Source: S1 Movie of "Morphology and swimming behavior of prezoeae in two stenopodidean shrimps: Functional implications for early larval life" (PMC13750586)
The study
The authors collected egg-bearing females of two shrimps in Kochi, Japan, the deep-sea sponge-associated Spongicola venustus and the shallow-water free-living Stenopus hispidus, kept them in aquaria until hatching, and described the form and behaviour of the newly hatched larvae. The prezoea is a brief stage around hatching in which the whole body is enclosed in a thin embryonic cuticle; the next stage is the first zoea.

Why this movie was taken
It records one living, untreated Spongicola venustus larva over the period between prezoea and first zoea. It was filmed with a Nikon D5600 camera mounted on a stereomicroscope. Single panel, pale animal on a dark background; no fluorescent marker or stain is mentioned. No labels, clock or scale bar are visible in the two frames checked. Frame interval, playback speed and the water temperature for this animal are not stated. Preserved prezoeae of this species averaged 3.58 mm in total length.

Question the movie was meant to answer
How do the larva's body shape, appendages and covering change over this period, if at all, and what movements accompany any change?

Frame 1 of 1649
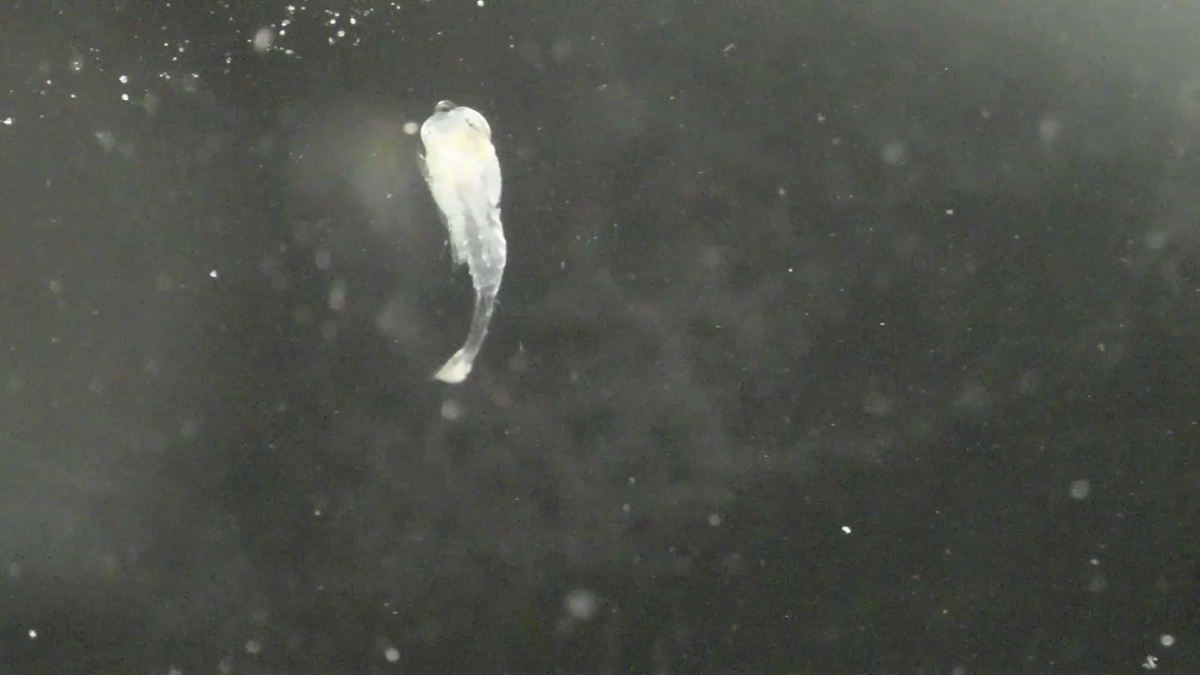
This larva appears to be still packed in its prezoeal form, a hatchling wrapped in one last embryonic cuticle, and is probably close to molting. The broad front end carries the head, eyes and thorax, and its dense, light-scattering, faintly yellowish interior probably includes remaining yolk. Behind it the clearer, segmented abdomen narrows to a compact tail fan (telson). The limbs lie bundled backward along the underside, and no rostrum or antennae project forward, only a small clear arch in front of the head. In the study's companion recordings, larvae of both species that lack a projecting rostrum, probably prezoeae, hold their antennae out and beat them. Tightly folded appendages therefore fit a larva that has stopped swimming better than prezoeae in general. The thin cuticle cannot be resolved here.

In decapods generally, the epidermis lays down the next cuticle beneath the old one, with spines and setae folded or telescoped inside. At the molt, muscle contractions and raised body-fluid pressure, often helped by water uptake, split the old layer and push the new parts out.

The movie tests whether this animal sheds its covering and unfolds into a first zoea, and which movements go with that. The abdomen is gently curved toward the underside, but a single frame cannot show whether it is beating or resting.

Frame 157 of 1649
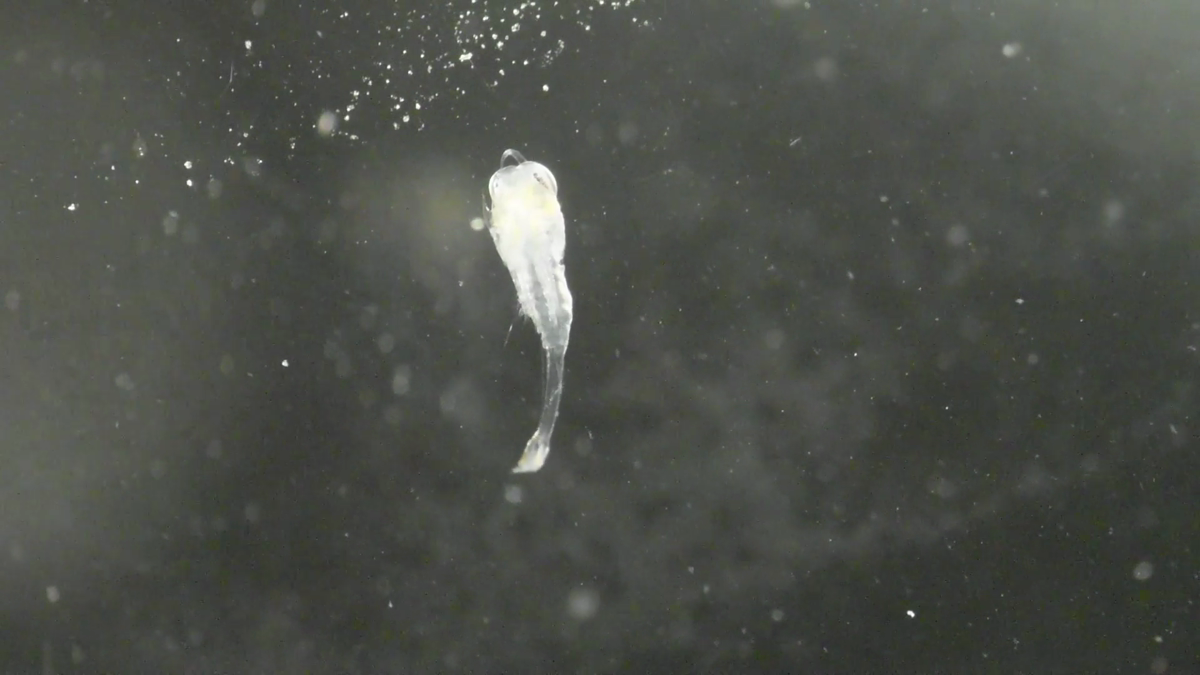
The larva has probably begun working loose from its embryonic covering. A clear arch, small in front of the head at first, stands up further by the current frame. It could be cuticle lifting off as fluid separates the layers, or a folded rostrum or appendage held in a bend; its outline alone cannot decide. A faint line runs beside the narrow abdomen, possibly loosened cuticle. The fine, ragged tips of the bundled limbs were already present at the start, so they do not show setae newly coming free.

The abdomen extends early and then alternates between straighter and more curved postures. Its narrow part ends up longer in view, although the magnification does not change. Straightening or tilt could explain this, as could soft body parts stretching out under fluid pressure. The small flexions probably help pump fluid and tug old cuticle from new, rather than propel the animal. The limbs remain bundled, so this is not yet a free zoea.

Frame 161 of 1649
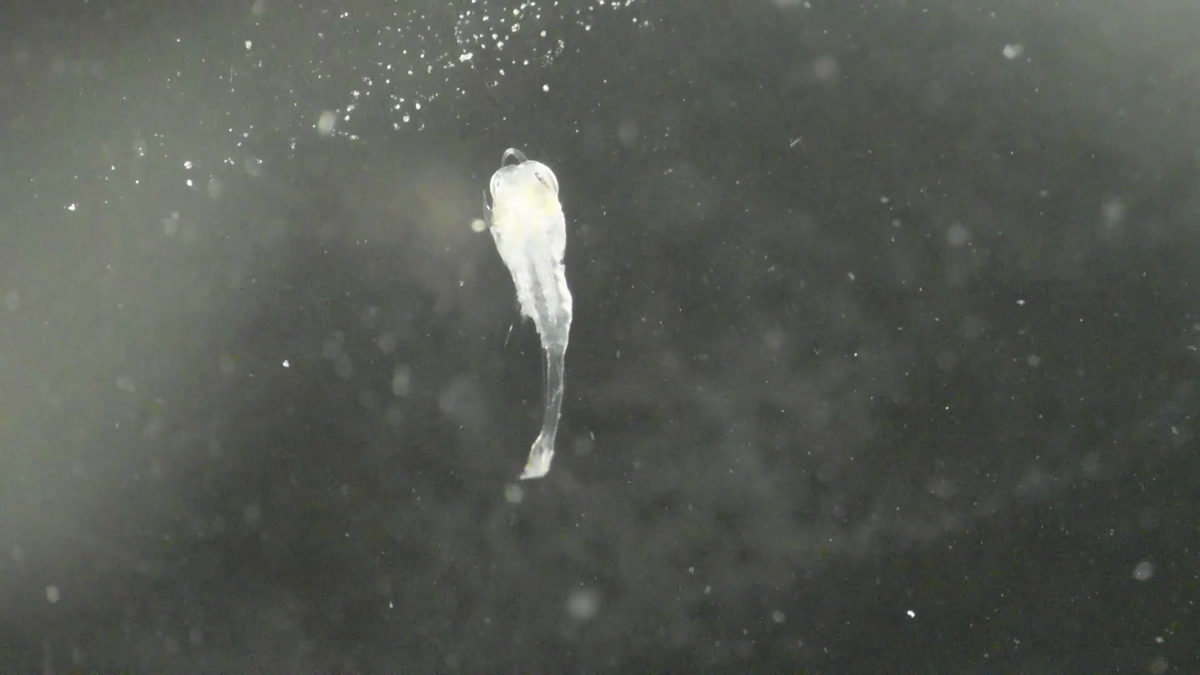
The larva stays in the same partly loosened state across these four frames, with no further step of the molt visible. Its only movement is a slight extension of the abdomen, which swings the telson a little back toward the body axis while the head and thorax hold still. This is probably a brief relaxation of the abdominal flexor muscles, or a weak pull by the extensors, within the small bending cycle already described. A bend this small, with no shift of the body, fits tugging inside a covering better than swimming, though it could equally be a resting adjustment.

The clear arch in front of the head keeps its shape while the tail moves, so this flexion does not visibly push it outward. The thoracic limbs remain bundled with their fine tips showing. The surrounding haze brightens because the lighting changed, so faint edges beside the abdomen cannot be read as cuticle lifting or settling here.

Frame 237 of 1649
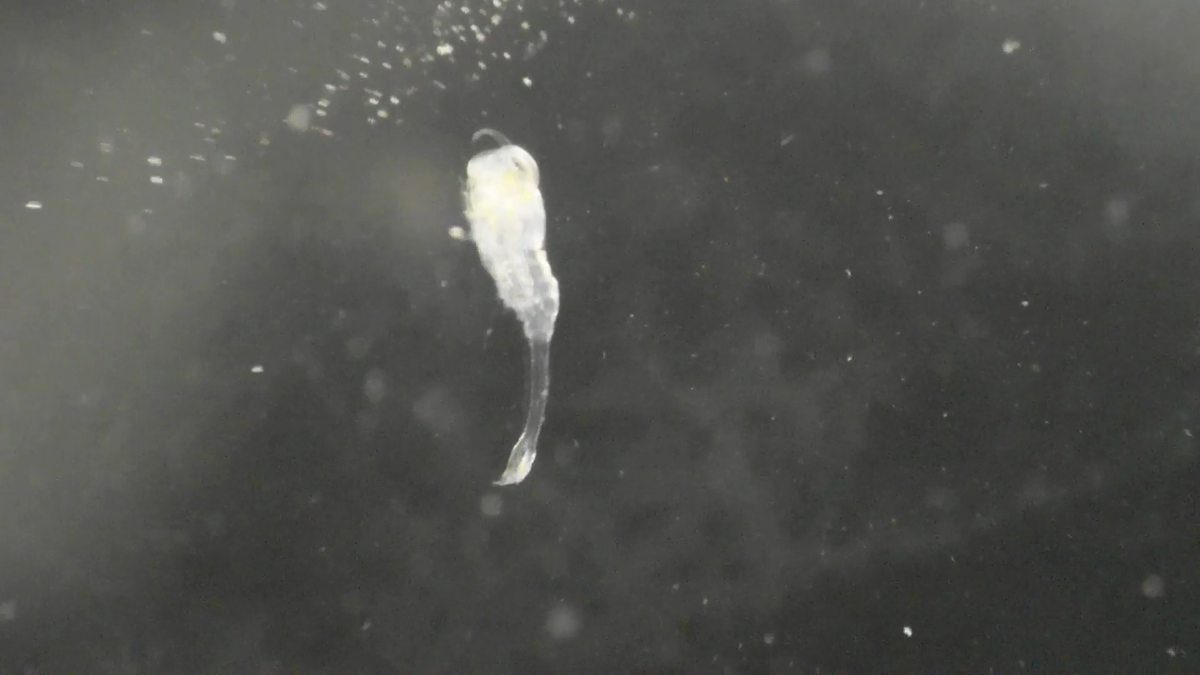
The larva is pushing a folded structure out ahead of its head, most likely the rostrum. Over several tail bends the clear arch rises, widens and leans toward the underside, ending as a long, slender hoop. A curved rod whose base is advancing while its tip is still held would look like this. That favours a bent rostrum over a blister of lifting cuticle, although the tip and the covering that would hold it cannot be resolved.

The abdomen flexes, straightens and flexes again, mainly near the telson, but the arch grows gradually rather than jumping with each bend. This suggests sustained body-fluid pressure extends it, with abdominal contractions perhaps adding brief pulses and tugs. A small pointed tip appears on the underside of the thorax, perhaps a limb or seta lifting from the surface. The round body next to it is a separate particle, which has lain beside the larva since the start. The main limb bundle stays folded back. The late displacement is shared by nearby particles, so it is not evidence of swimming.

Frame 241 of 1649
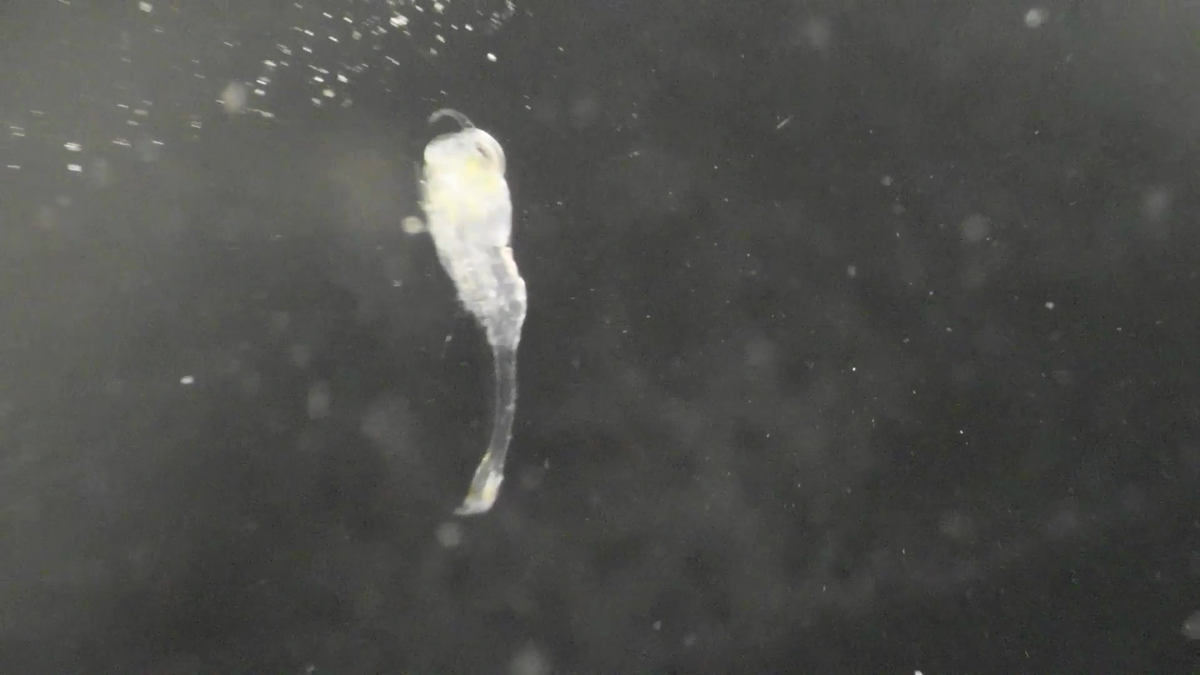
The larva holds its partly freed posture over these four frames, with no further step of the molt visible. Its apparent growth, of a little over a tenth, comes with a change of magnification, so it reflects the optics rather than swelling or stretching. The hoop in front of the head enlarges only in proportion, and its tip still curls back toward the underside. It neither advances nor springs back while the abdomen is almost still, which fits steady fluid pressure or its own stiffness holding it out, though the interval is too short to separate these.

The telson keeps its bend toward the underside, so the abdominal flexors may be holding a slight tone or simply resting between pulls. The thoracic limbs stay folded back. The small pointed tip on the thorax and the round particle beside it now overlap in view, so nothing can be said about further limb release there.

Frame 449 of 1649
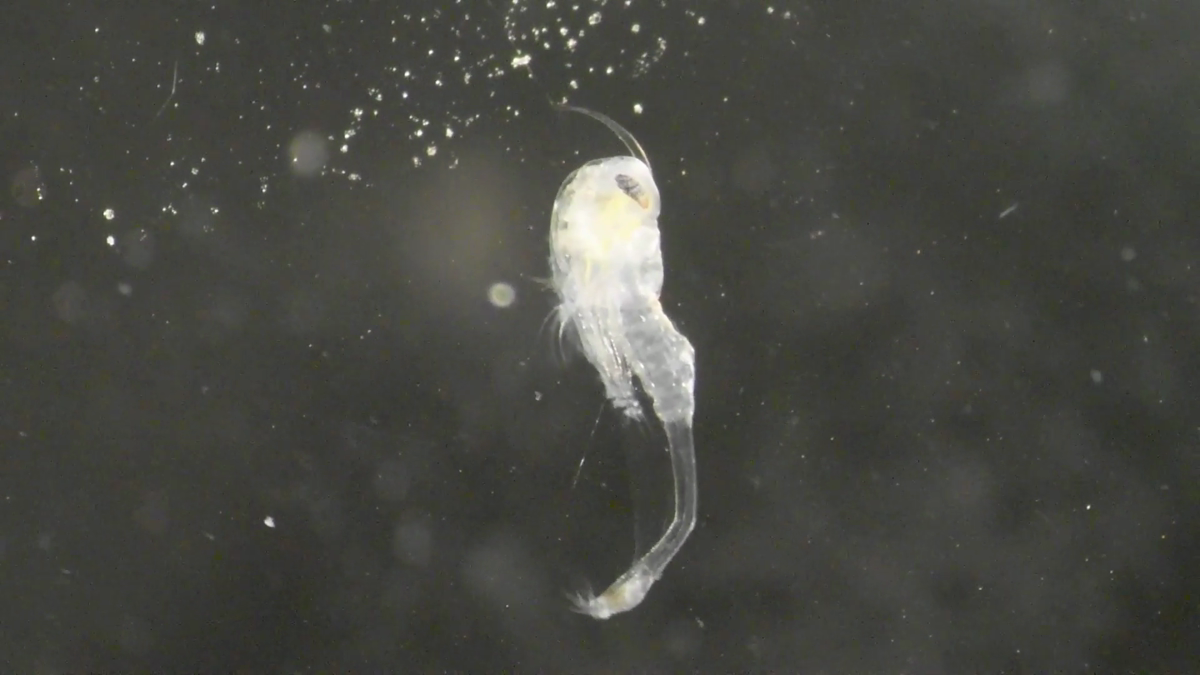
The larva is now clearly unfolding toward the zoeal form, front end first. The rostrum loses its hooked tip and sweeps out as a long, gently curved spine, lengthening relative to the head even after allowing for the higher magnification. The limb bundle then comes away from the abdomen: separate shafts appear, a gap opens behind them, and long curved setae fan out partway along its underside. The far end of the bundle becomes a pale, crumpled tuft, as sheath tips would if the new limbs were drawing back from them. A fringe also spreads from the tail tip, though sharper focus makes some of this detail easier to see.

This gradual sequence fits body-fluid pressure everting stiff new parts as the old cuticle gives way. Only late does the abdomen bend sharply partway along, probably a stronger flexor pull against remaining covering. A faint line spanning the bend from limbs to telson may be stretched cuticle, but no shed skin is resolved. Whether the curved setae belong to the new limbs or to the old covering cannot be told here. The limbs still point backward and show no paddling. The round particle beside the thorax drifts away.

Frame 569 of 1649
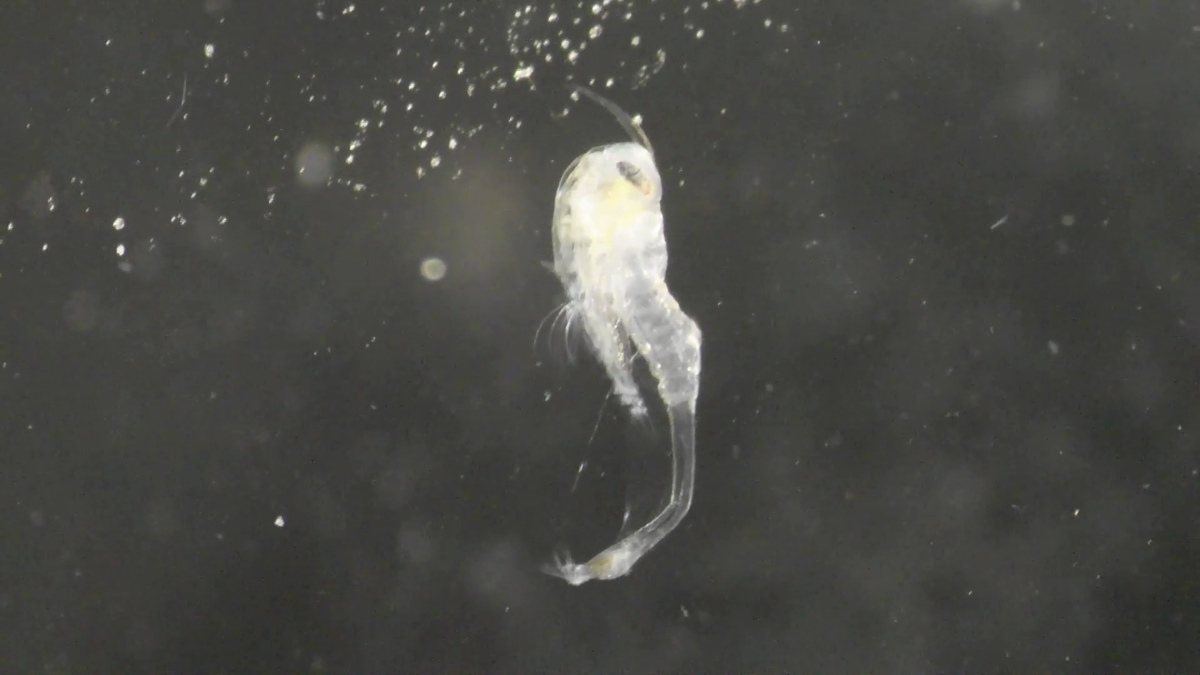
The larva first tightens its tail bend and then holds it, probably straining against cuticle still attached behind. Early in the interval the part of the abdomen behind the bend swings roughly 15 degrees further toward the limbs, after which it barely moves. This looks like sustained flexor tone rather than beating, since the body makes no swimming stroke. Meanwhile the fringed tail tip begins to stand off from the pigmented base of the telson, with the distance from pigment to outermost fringe growing by about a third. The new telson may be starting to draw back inside its old cuticle, though setae spreading would also lengthen the tip.

Fine lines now rise from the abdomen just ahead of the telson toward the limb tips, along a very faint sheet spanning the bend. They shift in position and sharpness while staying near the telson, as folds in a thin, tensioned membrane would. This strengthens the case for a stretched remnant of the embryonic cuticle, although no complete skin is visible.

The rostrum straightens further and points more forward, a modest change that tilt or focus could exaggerate. Long, curved setae spread more clearly from the limb bundle early on, but the shafts still point backward and do not paddle.

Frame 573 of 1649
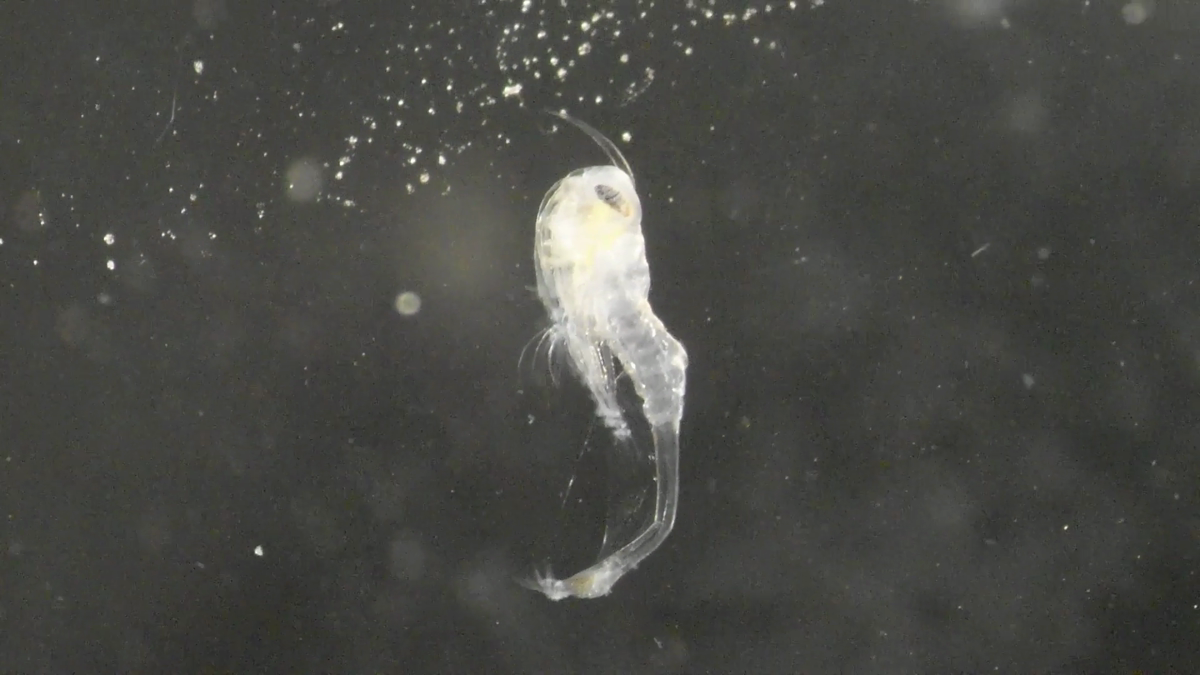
The larva simply holds its bent posture over these four frames, with no measurable step of the molt. The part of the abdomen behind the bend keeps its angle to the front part to within about a degree, no more than it varies while the animal is still, so no extra flexor pull can be claimed. The whole animal's displacement is shared by most nearby particles, so it is drift or stage movement rather than swimming.

The fine lines ahead of the telson remain, and a faint, speckled edge shows across the inner side of the bend. It could belong to a thin sheet of old cuticle, but a change of focus could also reveal it, so the earlier idea of a tensioned membrane is neither confirmed nor excluded.

The rostrum keeps its curve, and the limb shafts and spread setae do not beat. No new part comes free. A steady posture of this kind fits tonic muscle activity or an abdomen held in place by its covering.

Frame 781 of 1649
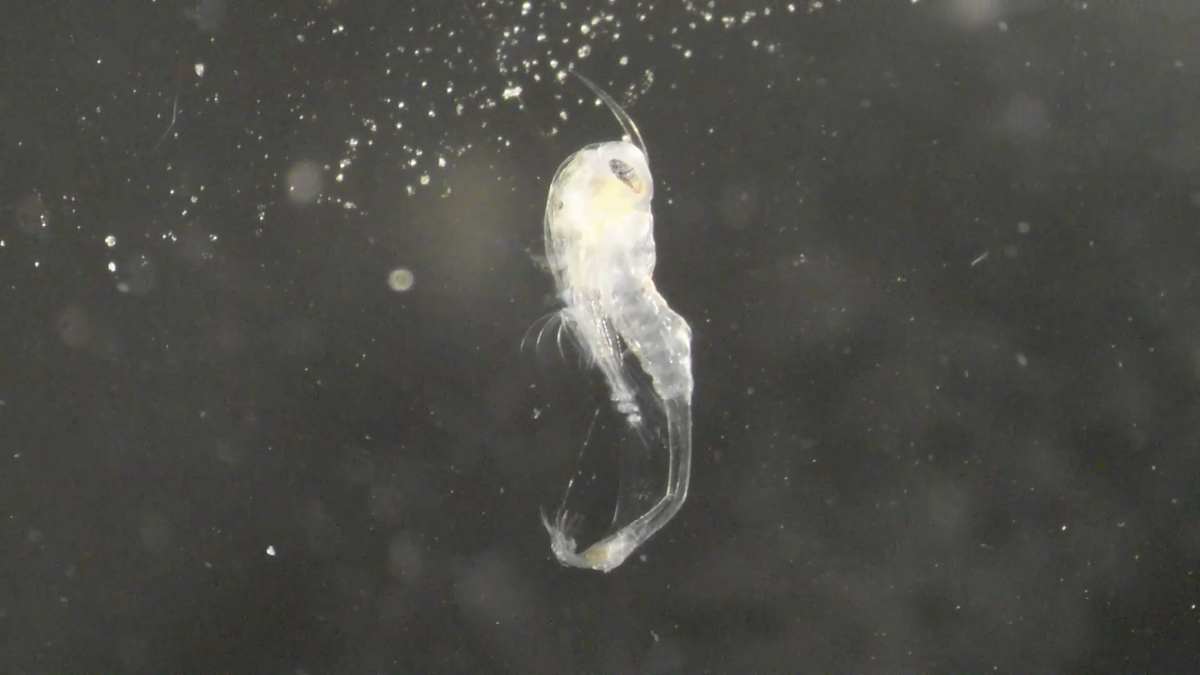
The larva is probably drawing its new telson back from the old cuticle around the tail tip, which folds over as it empties. The main abdominal bend keeps the same angle throughout, and the pigmented base of the telson does not turn. Only the pale fringed tip beyond it swings slowly toward the limbs, by roughly 40 degrees, and its distance from the pigmented base grows by about a fifth as a narrow neck appears between them. A tip flexed by muscle would be expected to stay continuous with the base; a loosening, crumpled sheath carrying the old tail setae fits better, although active curling of a flexible telson margin cannot be fully excluded.

The faint sheet across the inside of the bend, from the limb tips to just ahead of the telson, persists. It may pull on the emptying tail sheath and turn it toward the limbs.

The rostrum straightens a little more and points further forward, continuing its slow release. The limb shafts stay folded back and do not paddle, so the larva's small forward shift past the stationary background is probably drift, not swimming.

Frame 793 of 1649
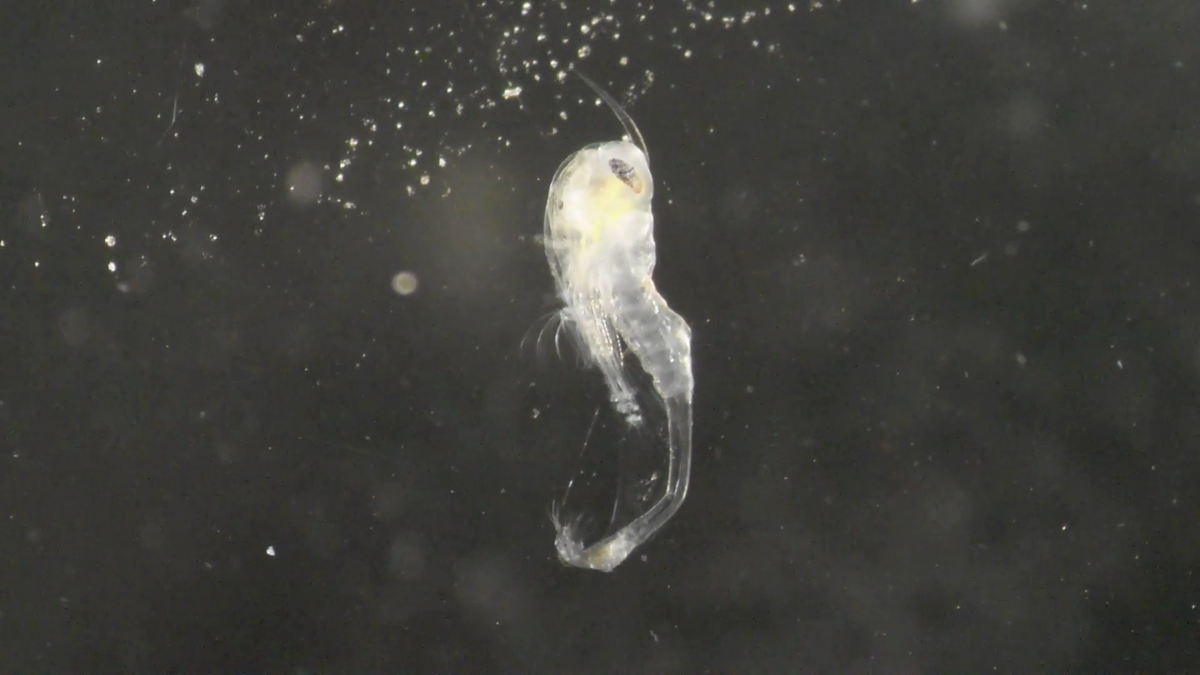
The larva keeps the same bent posture while the loose, fringed tail tip folds a little further toward the limbs. The head, the main abdominal bend and the pigmented telson base hold almost still, so this continues the slow turning of what is probably emptying tail cuticle rather than a new muscle stroke. Small bright creases become clearer on the inner side of the bend, along with a speckled edge beside the narrow abdomen. A membrane slackening and buckling would look like this, which slightly favours loosened old cuticle over a taut sheet, though focus and lighting could also bring the creases out, and a particle could account for the brightest one.

A small fringed tuft on the underside of the thorax swings gradually headward and stands out more squarely from the body. It is probably the tip of a small appendage beginning to move, or setae on the loosening cover; which cannot be told. The main limb bundle stays folded back without paddling, so release remains incomplete.

